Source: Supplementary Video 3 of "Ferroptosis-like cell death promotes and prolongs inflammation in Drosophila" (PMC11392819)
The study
The authors wound the ventral epithelium of living Drosophila embryos with a laser, a needle or targeted UV, and use three-colour live imaging to study cell death in the damaged tissue and how macrophages deal with it.

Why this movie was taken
It is part of the basic description of laser wounds. Embryos (stage 15 unless stated otherwise) are injected with two dyes before wounding. Red: macrophages (mCherry). Green: SYTOX, a dye that cannot cross an intact membrane and enters cells whose membrane has failed. White: far-red annexin V, which binds phosphatidylserine exposed on or accessible in dying cells. Columns, left to right: red, green, white, merge. The lower row magnifies the dashed box in the upper row. Frames are maximum projections of spinning-disc confocal stacks. The first frame is pre-wound; afterwards the clock shows minutes:seconds, ending at 30:00. The interval is not stated (62 frames, so perhaps about 30 s). Scale bars 10 µm.

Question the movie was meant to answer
Where and when does each dye label the tissue after a laser wound, how do the two patterns compare, and what do the macrophages do?

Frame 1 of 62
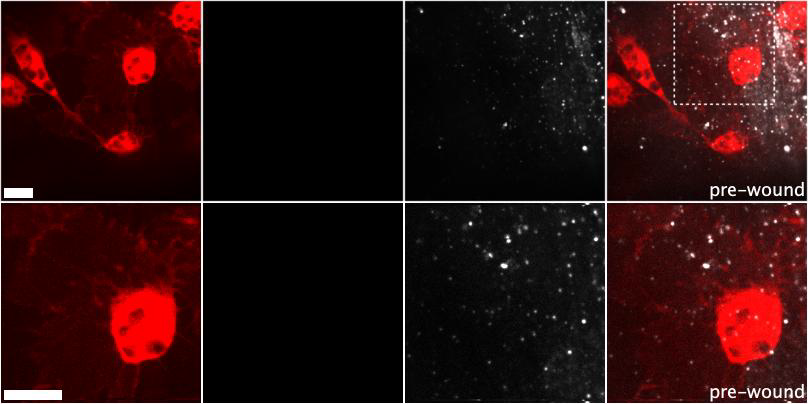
The tissue is the ventral side of a living Drosophila embryo: a single-layered epidermis, with macrophages patrolling the thin fluid-filled space beneath it. In embryos of this age, macrophages spread out over the ventral surface, extend thin lamellae and clear cells that die during normal development. Wounding will add a sudden load of damaged cells and draw macrophages in. The two injected dyes separate two features of that damage: SYTOX lights up nucleic acids only once a membrane has failed, while annexin V binds phosphatidylserine, either flipped to the outer surface or reached from inside through a ruptured membrane.

At this point the epithelium is intact, since no SYTOX-positive nuclei are visible. Annexin V shows only scattered small puncta and a diffuse haze toward one side, with no labelled whole cells; the puncta are probably developmental debris or dye aggregates, and they set the background for later frames. The macrophages are dispersed, one sitting alone in the magnified region with faint ruffled protrusions around it, and two others joined by a long, thin process. Dark vacuoles in their cytoplasm are probably phagosomes holding earlier apoptotic meals, so these cells may already be experienced eaters before the wound is made.

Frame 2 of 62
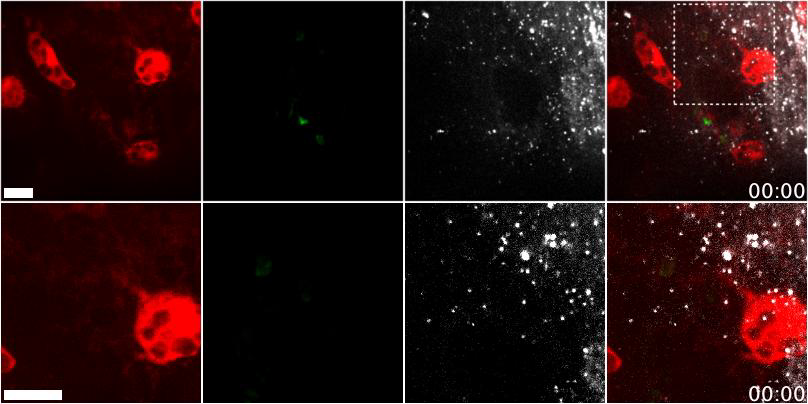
The laser has just broken open some epidermal cells, and SYTOX is the first dye to report it. A few faint, nucleus-sized patches now lie scattered between the macrophages, where there were none before, so membrane failure has let the dye reach nucleic acids almost at once. That speed fits direct physical rupture, since apoptosis usually takes much longer to permeabilise a cell. The weak signal probably means dye is still entering and binding, so these few nuclei may underestimate the damage.

Annexin V outlines no whole cells yet. Its puncta and one-sided haze look stronger, but this was background before wounding and the magnified view is noisier, so it is not evidence of new phosphatidylserine exposure.

The long process joining two macrophages is gone, and both cells look more compact. They may have retracted, or the laser may have severed or bleached the process. No macrophage has clearly turned toward the damage.

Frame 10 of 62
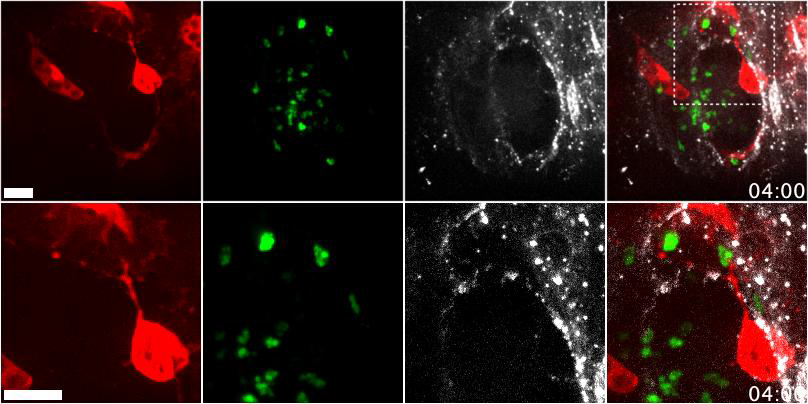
Necrotic damage is now concentrated inside the wound: SYTOX nuclei multiply within 1-2 minutes, then few new ones join while those present keep brightening steadily. The early few did underestimate the damage. Most cluster in the wound's interior, with scattered ones near its margin, as expected if the laser ruptured cells directly or left some leaking slowly. The wound also gapes: nuclei on opposite margins move roughly 3-9 µm farther apart between 1:00 and 4:00, probably as tension in the cut epithelium is released.

Annexin V follows from about 1:30 in a different pattern. It lines an oval, dark core and spreads faintly into a second contour farther out, with little label over many SYTOX nuclei. The core may have lost the membranes annexin would bind, while torn or stressed edge cells present phosphatidylserine. Annexin alone cannot separate exposure from rupture.

Macrophages now respond. The one beside the wound extends fine protrusions, then by 3:30 gathers them into one process reaching a SYTOX-positive nucleus; projection cannot prove contact, and no engulfment is evident. Another spreads along the opposite margin, and a third arrives near the reached nucleus. The elongated cell across the wound shifts by about 6 µm, but its neighbour shifts similarly, so this may be tissue displacement rather than crawling.

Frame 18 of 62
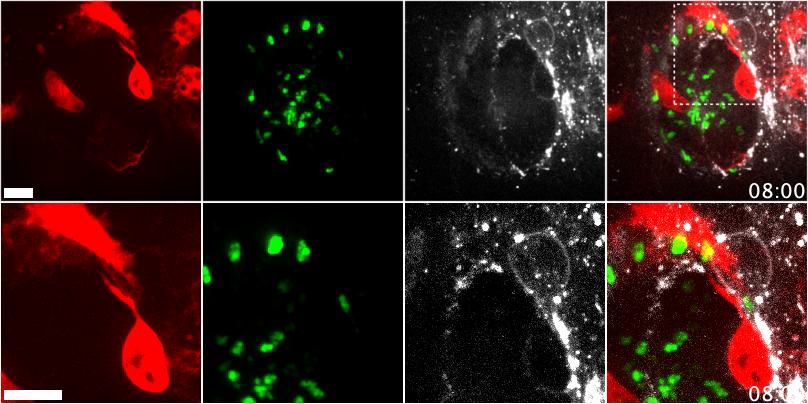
Macrophage recruitment is now outpacing clearance while the wound keeps gaping. The macrophage that arrived above the wound spreads along the margin until its front overlaps several SYTOX nuclei, including the one reached earlier. The lone macrophage's process thickens and forks toward this newcomer while its body narrows to a teardrop. More vacuolated macrophages appear outside the wound from about 5:30, but SYTOX nuclei beneath the macrophages stay in place, so overlap is not yet evidence of uptake. Across the wound, the elongated macrophage's thin tail parts from its body around 6:30-7:30, leaving a small mCherry-positive bead behind.

Membranes continue to fail: more SYTOX nuclei emerge in an arc at the margin, and the central cluster brightens by over half as well. This delayed labelling fits slow leakage in partly damaged cells, although slow dye access could contribute.

Annexin V reveals a new, roughly 10 µm round contour near the rim, faint at 5:30 and clear by 6:30, with no obvious SYTOX nucleus inside. It is probably a swelling cell or membrane bleb with accessible phosphatidylserine; apoptosis is possible but unproven. A fainter arc that seems to bulge into the core follows the edge of the teardrop macrophage, so it reports that cell's surface, or dye gathered against it, rather than another dying cell.

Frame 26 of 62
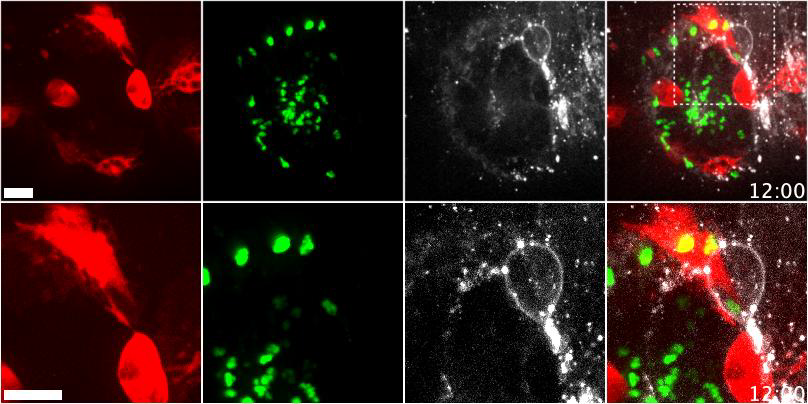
Macrophages keep gathering, but this has not yet become visible clearance. Around 11:00-11:30 the thin process on the lower margin gives way to a vacuolated macrophage body, with another patch of cytoplasm beside it, so the process was probably the leading lamella of a cell arriving from below or out of focus. The vacuolated cells outside the wound extend toward the annexin-rich margin, while the elongated macrophage opposite rounds up. It excludes the annexin haze around it, so its membrane is probably intact. The teardrop cell keeps its process toward its neighbour, whose body narrows. SYTOX nuclei under that neighbour barely move and do not fade.

Membrane integrity is still failing slowly, with a few more SYTOX nuclei along the margin and in the central cluster. The central nuclei are also drawing closer together while the margin stays wide, so they probably sit in a different layer or in collapsing tissue. Annexin V brightens in an irregular patch among them.

The annexin-lined balloon brightens and stretches to roughly 10 by 13 µm, and its lower end now overlaps a faint SYTOX nucleus. It could therefore be the swollen membrane of a necrotic cell, weakening the apoptosis reading, although projection may simply superimpose the two. Its intact outline argues against engulfment so far.

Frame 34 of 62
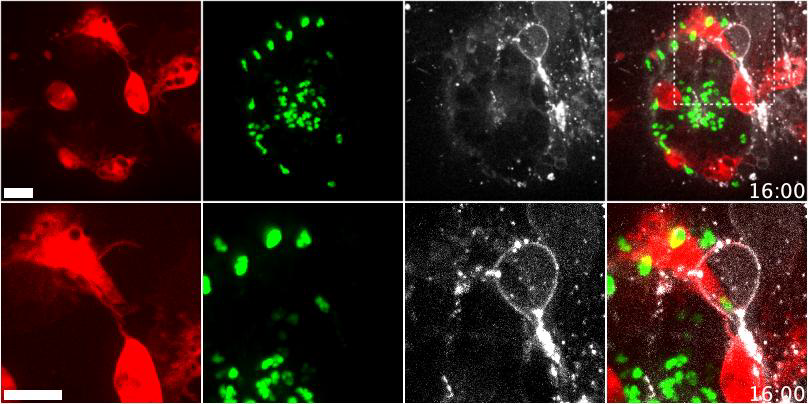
A macrophage may now be starting to take up a necrotic nucleus. On the upper margin, its edge raises a small ring at about 14:30, which by 16:00 surrounds a dark hole 2-3 µm wide. This hole nearly coincides with a bright SYTOX nucleus, so it is probably a phagocytic cup or new phagosome; a fluid-filled vacuole merely projected over the nucleus remains possible. The macrophage withdraws from the neighbouring SYTOX nucleus, leaving it in place, so that earlier overlap was not uptake.

The same cell extends a thin, curved process from 14:00 along the annexin-lined balloon's upper contour. It may be probing accessible phosphatidylserine, but the balloon has stopped growing and stays intact.

A second, fainter annexin-lined sac emerges beyond the balloon from about 12:30-13:00. It is more than 10 µm wide, runs out of the field, and shows no SYTOX nucleus in its visible part, so swelling is not confined to one cell or bleb.

Membranes still fail at the margin, where another SYTOX nucleus emerges by 14:00 and brightens. Annexin V reveals small, round contours by the lower margin, probably further blebs or swollen cells. Nearby, the patch of macrophage cytoplasm condenses into a compact second cell.

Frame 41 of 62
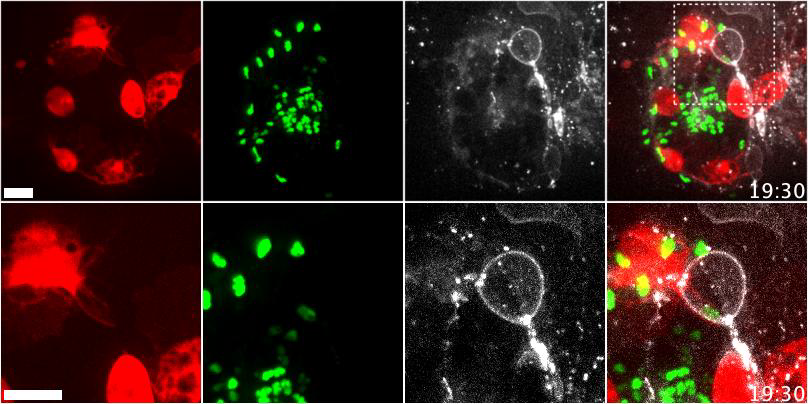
The macrophages are rearranging their protrusions without clearing the necrotic tissue. The bridge between the upper macrophage and the teardrop cell thins, then breaks around 17:00-17:30, and the teardrop cell retracts its stump into a smooth oval. The upper cell draws back too, leaving a thin looped lamella along the annexin-lined balloon's wound-facing side, while its probing process over the top collapses. These contacts were therefore transient, perhaps sampling or adhesion between neighbours.

The balloon keeps its size and outline, and the larger, fainter sac beyond it now separates from its contour. The bright annexin strand at the balloon's foot persists after the teardrop's process leaves, so the phosphatidylserine probably belongs to damaged epithelium or debris rather than to the macrophage.

The suspected phagocytic cup now looks doubtful: the dark hole persists but sits about 2 µm to one side of the SYTOX nucleus, so it may be an ordinary vacuole.

Recruitment continues as the vacuolated outer macrophage closes on the oval cell and a thin process joins the two macrophages along the lower margin. Most SYTOX nuclei persist and their total signal rises more slowly, so membrane failure is tapering off. One nucleus on the lower margin dims as it slides toward the edge of the imaged region, which need not mean clearance.

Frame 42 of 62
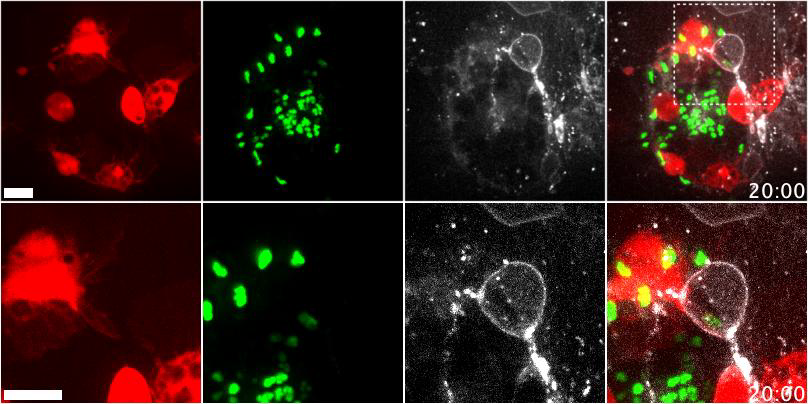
The upper macrophage is sampling the damaged epithelium again, still without removing any. A faint process that was only a spike a minute earlier now reaches roughly 10 µm, crossing the upper contour of the annexin-lined balloon, where its earlier probe had collapsed. Such fast, thin growth is probably actin-driven. The cell's lamella also curls into a roughly 3 µm ring toward the wound, but the ring lies between SYTOX nuclei, so it is probably a ruffle or macropinocytic cup rather than uptake of a nucleus.

The upper margin, its SYTOX nuclei, the balloon and the macrophage all shift about 1.5-2 µm toward the opposite margin, while the central cluster and far margin move the same way by about 0.8-1.3 µm. Part of this is therefore a shared shift of the tissue, and part is deformation. The extra movement could be wound-edge contraction or uneven stretching during an embryo movement; one interval cannot distinguish them. The dark vacuole moves with its neighbouring SYTOX nucleus but remains beside it, so engulfment is still unsupported. No new membrane failure is evident.

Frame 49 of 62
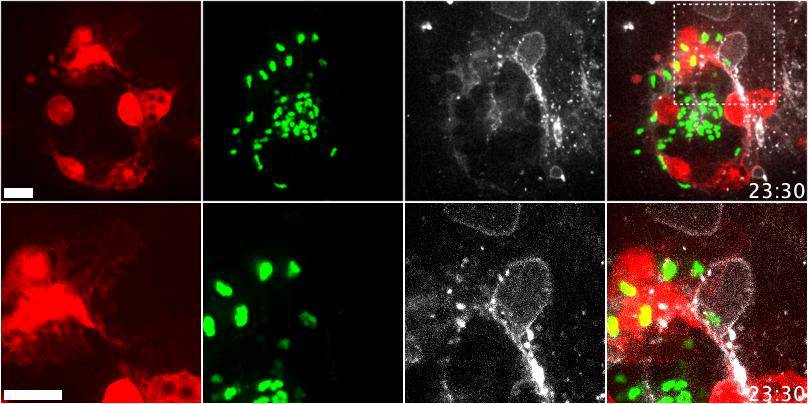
The wound appears to be starting to contract, while the upper macrophage spreads over the annexin-lined balloon. The upper margin advances about 2.5 µm toward the wound, against about 1 µm for the central cluster and far margin, so embryo movement alone does not explain it. The area enclosed by tracked margin nuclei has fallen about 10% since 19:30, probably through early pulling in of the epithelium.

The macrophage's separate spikes at 20:30 give way by 22:30 to a faint, ribbed fan over the balloon's upper part, probably an actin-rich lamella. A second, pointed process persists toward the annexin strand at the balloon's foot. The ring on its wound side has gone, and short fingers replace the smooth lamella by 23:30. SYTOX nuclei beneath the cell stay bright, so there is still no visible uptake of a nucleus.

The balloon narrows from roughly 10.5 to 8.5 µm while lengthening slightly, and its rim dims while the strand stays bright. It may be deflating or being squeezed; nothing shows the macrophage consuming it.

In the vacuolated macrophage on the lower margin, two annexin-bright puncta stay with the cell as it shifts, so it probably carries small debris inside or on its surface. Across the wound, another vacuolated macrophage presses against the oval cell. SYTOX signal creeps up, mostly in the core.

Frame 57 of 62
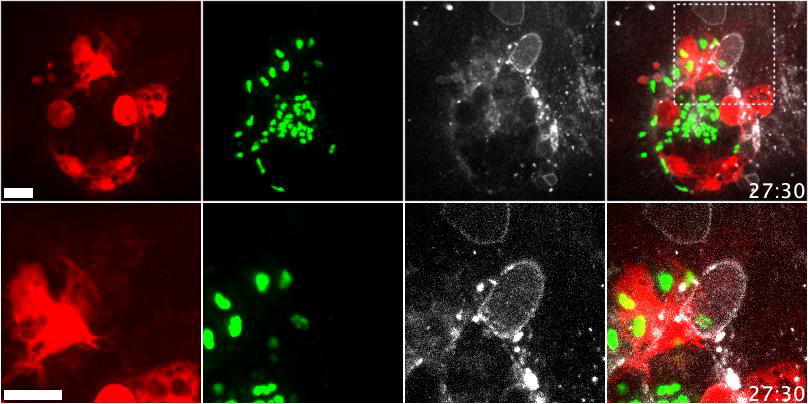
The annexin-labelled membrane at the wound edge is now coming apart, while the wound keeps contracting and the macrophages still change shape more than they clear. The strand at the balloon's foot, continuous until about 25:00, thins by 26:00 and is reduced to separate bright clumps by 27:30, probably torn membrane retracting or vesiculating. The balloon meanwhile changes from a teardrop to a smooth oval, as if released from a pull at its base, so its earlier narrowing need not mean deflation. The SYTOX nucleus still overlaps its lower end.

The upper margin advances about 2 µm more, and a SYTOX nucleus on the lower rim now moves about 1 µm the opposite way, toward the wound. The area enclosed by margin nuclei falls a further 7% or so, which favours real contraction over a passing embryo movement.

The upper macrophage withdraws its long process from the strand to a forked stub. Its fan fades, though straight spikes still point toward the balloon. Fingers reach into the wound around 25:00-26:00, then mostly shorten. Because macrophage signal never encloses the strand, engulfment is unsupported.

On the lower margin, a third compact macrophage body resolves from 25:30, joined to its neighbours by thin processes. SYTOX nuclei remain bright, including those beneath macrophages.

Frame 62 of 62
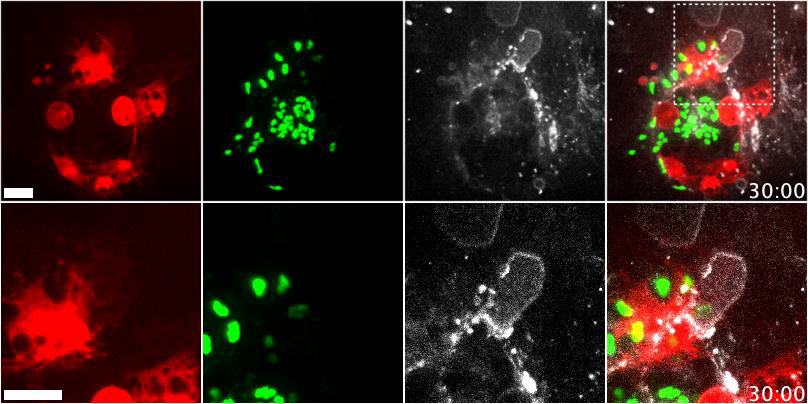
The annexin-lined balloon is now collapsing. It stays a smooth oval until about 28:30, then flattens along the side facing the macrophage and by 30:00 is a bent, narrower sac with a folded, brighter base. A leak of its contents or pulling by attached membrane could explain this. The brighter annexin V probably reflects stacked, crumpled membrane as much as new binding. The SYTOX nucleus at its lower end moves almost 3 µm deeper into the sac's outline relative to its neighbours as the sac deforms, hinting at a physical link between them. The second, fainter sac outside it keeps a smooth outline.

The upper macrophage projects a straight spike toward the collapsing sac's base at 29:00-29:30, then replaces it with short fingers beside the folded membrane. It may be tugging on the membrane, but contact is unproven and no cup encloses it. Dark vacuoles multiply in its cytoplasm. A small, faint SYTOX spot lies under its front, but the spot stays put, so this is overlap rather than evident cargo. The oval macrophage sends a thin process along the margin.

After 30 minutes, SYTOX nuclei still fill the interior and dot the margin, while annexin V marks edge membranes most strongly and a smaller patch in the core. The wound's outline contracts only slightly in this interval. Recruitment and probing have clearly preceded any visible clearance of nuclei.

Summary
A laser wound leaves ruptured, leaking and surviving cells side by side, and patrolling macrophages gather around them. Before wounding, no nuclei take up SYTOX, and annexin V marks only background puncta. SYTOX enters a few nuclei in the first post-wound frame (about 0:00), then many within 1-2 minutes, consistent with direct membrane rupture. Labelling then climbs steadily at the margin and in the core, slowing from about 16:00-20:00 without fully stopping, so some cells probably leak slowly. Annexin V becomes distinct from about 1:30, mainly on membranes along the wound edge. It also outlines a balloon from 5:30-6:30 that enlarges by about 9:00-12:00 and collapses after 28:30, a larger, fainter sac from about 12:30-13:00, and small rings by the lower margin.

The wound gapes over the first 15 minutes or so. After about 19:30 the area enclosed by tracked margin nuclei falls by roughly 17%, so contraction has begun, but the wound stays open.

The first macrophage reaches toward damage by 3:30. Others arrive or resolve around the rim, spreading, probing and retracting through 30:00. The central cluster remains largely uncovered, and SYTOX nuclei persist even beneath macrophages. Recruitment and sampling therefore precede visible clearance.

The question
The movie answers this partly. SYTOX labels interior nuclei and a few margin nuclei first, then more of both, while annexin V follows along edge membranes and rounded contours (frames 2, 10, 18, 34). The patterns meet at the margin. In the core they mostly differ, although an annexin patch slowly brightens within the SYTOX cluster. The result is a necrotic centre with an annexin-rich periphery rather than two exclusive zones. Annexin V cannot distinguish apoptotic exposure from access through rupture, so this movie alone leaves the mode of edge-cell death open. In the same paper's single-cell UV movie (Supplementary Video 4), one dying cell carries both dyes and swells inside a smooth annexin ring, so annexin V here need not mean apoptosis. Dye access and projection could also affect the patterns.

Macrophages clearly gather around the rim and probe it (frames 18-62), but engulfment of a nucleus or balloon is not shown: the best candidate, at frame 34, looked like an ordinary vacuole by frame 41. One lower-margin macrophage does carry small annexin-bright puncta as it moves, suggesting that small debris is handled before large corpses; whether the puncta are internal, or came from the wound, is not resolved.

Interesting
1. The annexin-lined balloon swells, holds its shape, then folds. It may be a giant bleb or an osmotically swollen, dying cell. Its SYTOX nucleus stays with it for about 20 minutes and shifts as it folds, which favours the latter with moderate confidence. In cultured cells, ballooning is typical of ferroptosis and other lytic deaths, and is lost when the membrane finally ruptures (PMC10987646). A membrane reporter, z-stacks and changed osmolarity would test this.

2. Two macrophages at opposite sides of the wound become smooth and rounded, while the upper one stays ruffled. One of them leaves its tail behind as a bead at about 7:00 and is rounded by about 10:00; the other retracts its process after 17:30. They retain mCherry and show no clear SYTOX nucleus, and the first excludes the annexin haze around it, so gross rupture is unlikely. They may be stressed, confined or arrested; the shape change is clear, its cause uncertain. Tracking actin and calcium, and wounding without directly irradiating macrophages, could separate these.

3. Central SYTOX nuclei are smaller and more tightly packed than many at the margin, and they draw together while the margin gapes. This independent movement suggests another layer, perhaps the nerve cord, which lies across the narrow space where macrophages crawl (PMC4912690); collapsing epidermal remnants remain possible. Confidence is low to moderate because projection hides depth. Epidermal and neuronal nuclear markers with z-resolved imaging would identify them and help explain why macrophages remain at the rim.

